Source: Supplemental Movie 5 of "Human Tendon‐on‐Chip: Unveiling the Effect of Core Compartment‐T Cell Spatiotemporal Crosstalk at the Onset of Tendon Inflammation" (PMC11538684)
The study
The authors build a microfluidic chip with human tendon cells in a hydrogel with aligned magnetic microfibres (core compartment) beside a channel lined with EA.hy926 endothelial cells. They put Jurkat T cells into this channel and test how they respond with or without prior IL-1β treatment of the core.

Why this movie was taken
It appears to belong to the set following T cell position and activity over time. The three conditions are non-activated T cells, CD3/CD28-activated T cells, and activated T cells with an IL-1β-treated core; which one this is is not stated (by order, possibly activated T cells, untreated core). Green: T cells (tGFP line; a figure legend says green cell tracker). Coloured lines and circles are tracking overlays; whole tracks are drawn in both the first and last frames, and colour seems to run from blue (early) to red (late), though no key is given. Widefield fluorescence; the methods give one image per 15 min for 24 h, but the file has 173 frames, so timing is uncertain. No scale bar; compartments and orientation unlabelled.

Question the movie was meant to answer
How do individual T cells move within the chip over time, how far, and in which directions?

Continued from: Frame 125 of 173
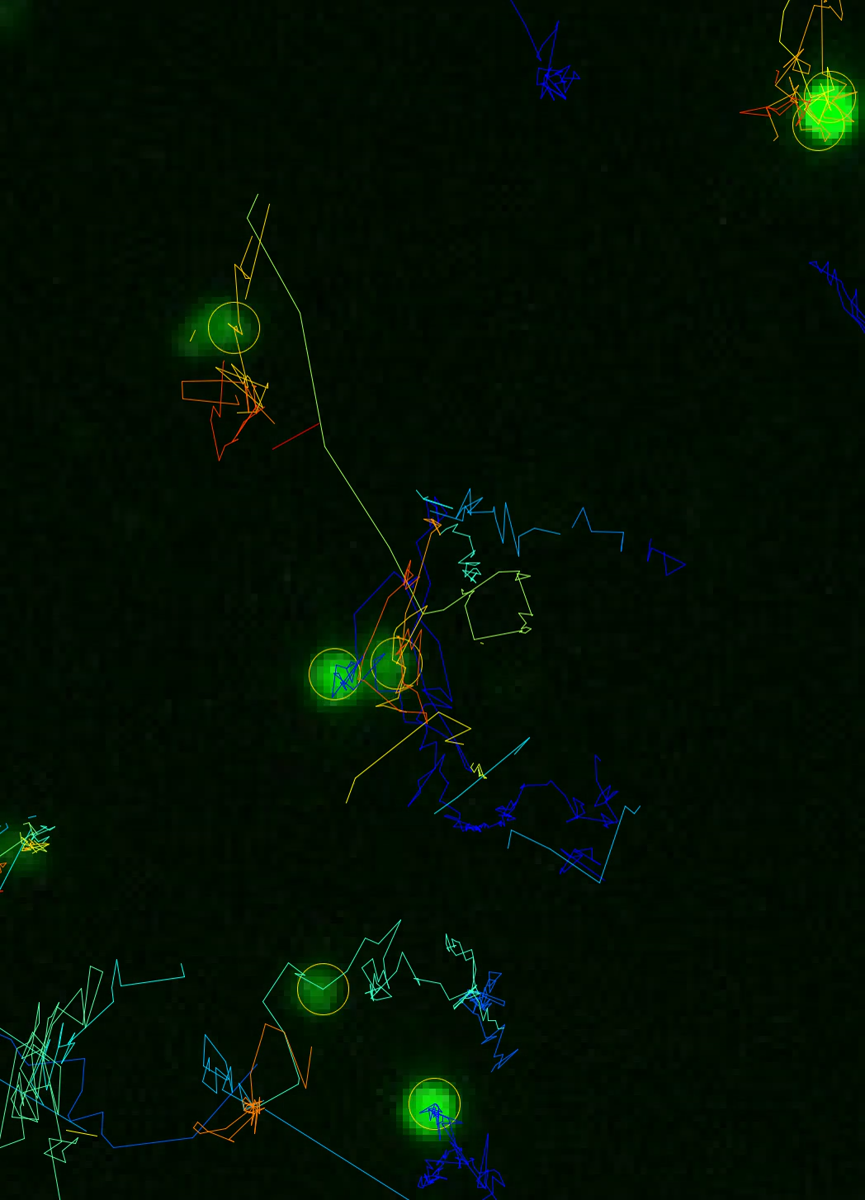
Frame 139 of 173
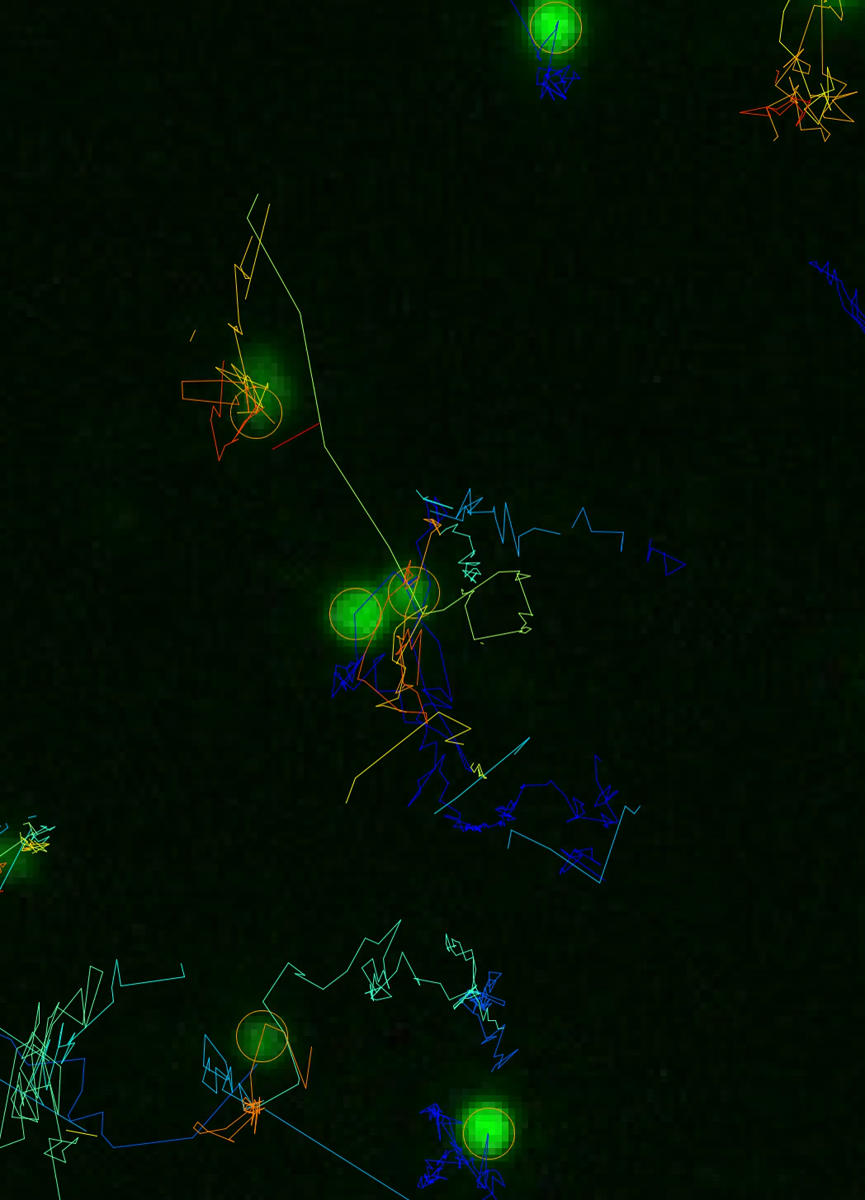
The touching pair ends a local phase with a joint step. Through frame 137 the brighter T cell stays within about a diameter while its partner keeps to one side of it, tilting a little up and down, with their centres about one diameter apart; the contact pivots less than before. By frame 139 both have moved about one diameter toward the runner, still in contact, as expected if adhesion lets one crawling cell tow the other.

The runner returns about one diameter toward the pair by frame 127, then stalls while its dim lobe shifts from its side to above it. Such pivoting favours a loosely attached second cell over a fixed tail, though blur leaves this open.

The lower dim cell travels about two and a half diameters by frame 134, then partly reverses. The lowest bright cell does likewise, stepping back a diameter after frame 138, in the same direction as the pair. Local fluid motion could contribute to that coincidence, but the runner and lower dim cell barely move then, arguing against uniform flow. One bright cell largely exits as another enters, so the sampled population keeps changing.

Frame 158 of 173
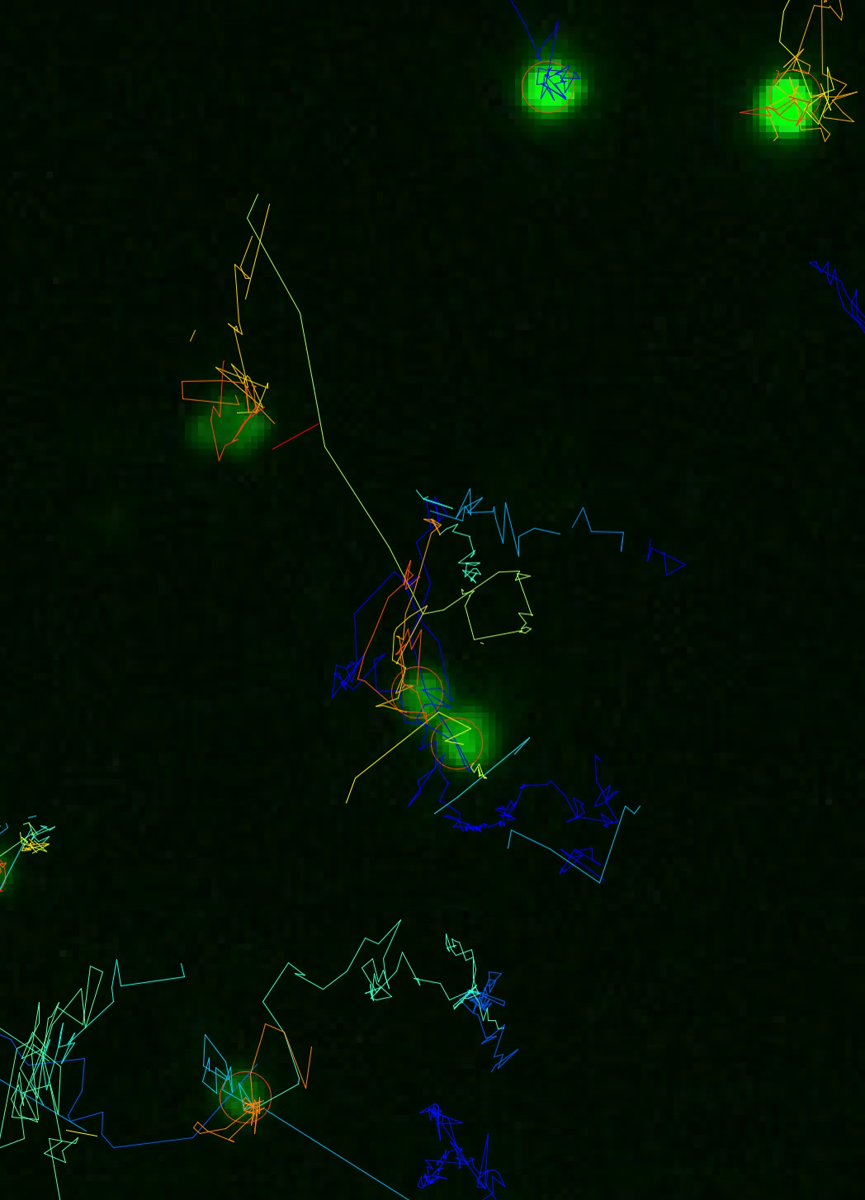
The touching pair makes its longest joint journey so far, with the brighter T cell now leading. By frame 142 both cells have moved over a diameter toward the runner, and they hold there through frame 147. In the single step to frame 148 they jump about two diameters the other way, still touching, then go on with pauses and small reversals to end more than three diameters from the turning point by frame 158. The dimmer cell, which led the earlier trip, now trails in line. Either member can therefore be in front, so each may crawl and tow the other through integrin adhesion, although so abrupt a start could also be a loose doublet slipping or being carried.

The lower dim cell covers about two diameters by frame 142, comes partway back around frames 149–150, then settles. While it first moves out, the lowest bright cell largely leaves the field and two bright cells opposite move inward. All head roughly the same way, so my case against a shared push or cue is weaker here. The pair's opposite step and the nearly still side cell still argue against uniform flow or stage drift. During the pair's jump at frame 148 the bright cells stay still and the runner shifts slightly the opposite way, so that jump is local.

The runner stretches sideways and recoils, then shifts about a diameter late: shape change with little travel.

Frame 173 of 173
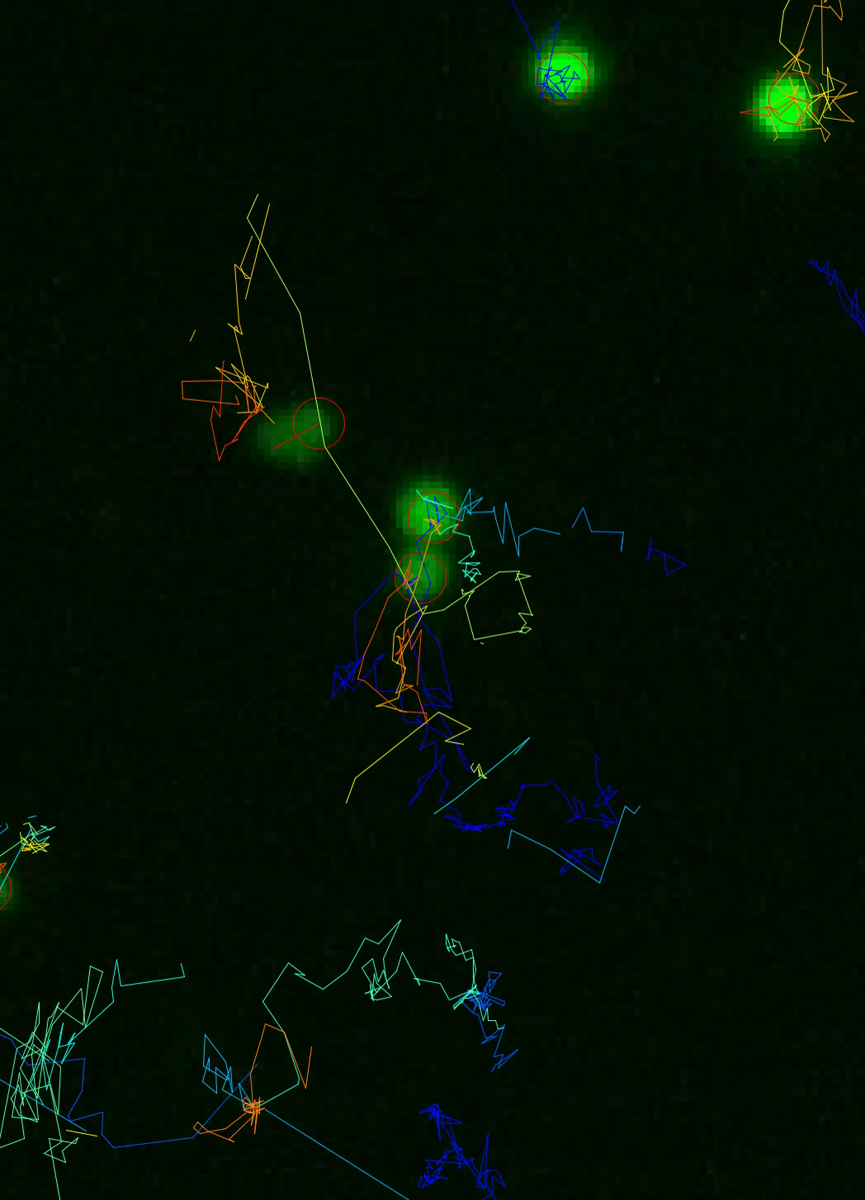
The touching pair retraces its last trip in one fast burst, so that journey was not a lasting migration. Both T cells linger through about frame 161, then travel roughly four cell diameters back toward the runner by frame 168 and stop. As they reverse, they pivot so that the brighter cell again leads and the dimmer one trails. Having led both recent legs, the brighter cell is probably towing its partner by actomyosin crawling, with adhesion strong enough to hold yet loose enough to swivel. Passive carriage of the doublet is less likely, because the bright edge cells barely move.

The runner, still elongated, wanders and then shifts over a diameter toward the pair, mostly after frame 170, narrowing the gap to about three diameters. One convergence cannot show attraction. The lower dim cell stays in place at steady brightness through frame 172 and is gone at frame 173. So abrupt a loss suggests sudden detachment, rupture with escape of the label, or a quick move out of focus; nothing in the last frame tells which.

Overall, these T cells make long, bursty, reversing paths that often yield little net displacement, without a sustained common direction in this field.

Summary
The chip lets T cells adhere and move beside an endothelial-lined channel and a tendon-cell core, although only the labelled T cells are visible. From frame 1 they behave as individuals, alternating local pauses with short bursts, probably by cycles of actin protrusion, adhesion and myosin contraction.

Two neighbours meet by about frame 5. The dimmer one circles and stretches against its partner through frame 39, and apparently stays with it to frame 173, although tracking breaks around frames 110–112. Another cell shuttles along a recurring axis between about frames 49 and 104. The dim upper cell creeps and pauses, then runs about eight diameters around frames 105–109, stalls and later wanders back. From frame 114 the pair travels together, reversing several times, with a two-diameter jump at frame 148 and its longest fast trip in frames 161–168.

A faint optical boundary, perhaps a liquid or air interface, sweeps across the field in frames 105–115, dimming each cell as it passes. The upper cell's run and the pair's brief step at frame 110 coincide with it. The pair and the runner are quiet in frames 41–103 and move three to four times farther per frame after frame 115, so conditions may have changed, although both were also more mobile before frame 40.

Neighbouring cells often pause or move oppositely meanwhile, and a side cell stays still for long periods, arguing against uniform flow or stage drift. Crawling is the likeliest mechanism for most moves, but loose attachment and local fluid disturbance remain possible, especially around frames 105–115.

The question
The movie answers this partly. T cells move in bursts, ranging from jitter in place to a run of about eight diameters (frames 105–109), and often reverse (frames 75–85, 145–168). Individual headings diverge. Yet comparing frames 1 and 173, the pair has shifted about six diameters and the runner seven to eight, roughly the same way, and the lower dim cell about five, partly toward that side (frames 1–172). All three had already gone two to four diameters toward that side by frame 104, before the boundary crossed. A weak shared bias is therefore possible, though these few cells cannot establish it. Without compartment labels, scale bar, certain timing or stated conditions, direction toward the core, speed in micrometres and the effects of activation or IL-1β cannot be read. Broken tracks also make path lengths unreliable.

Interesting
1. A T cell pair stays together while pivoting and travelling (frames 5–173). It could be a T cell–T cell adhesion, perhaps through LFA-1 and an ICAM, which are known to join leukocytes to each other (PMC10886500), letting one cell tow another. Doublets also appear in two companion movies of this set, so pairing is not special to this one. I am fairly sure of lasting contact, but unsure of molecule or towing. LFA-1 blockade with membrane and actin imaging, after labelling the two cells differently, could test it.

2. The dim cell switches from local wandering to a fast, straight run, then stops (frames 105–114), just as the optical boundary crosses. It may have sustained polarity briefly, or been detached and pushed by disturbed fluid. I am fairly sure of the displacement and the coincidence, but not of the cause. Faster three-dimensional imaging with an actin reporter, flow-tracer beads, a transmitted-light channel to identify the boundary, and Arp2/3 or myosin inhibition would separate these.

3. One cell shuttles along nearly the same axis (frames 63–90). An endothelial border, fibre or tether might confine it, though its later turn weakens a fixed track and its place beside the edge of view can make the path look straighter. Confidence is low. Imaging endothelial junctions and fibres with the T cells in a wider field would show whether reversals align with them.

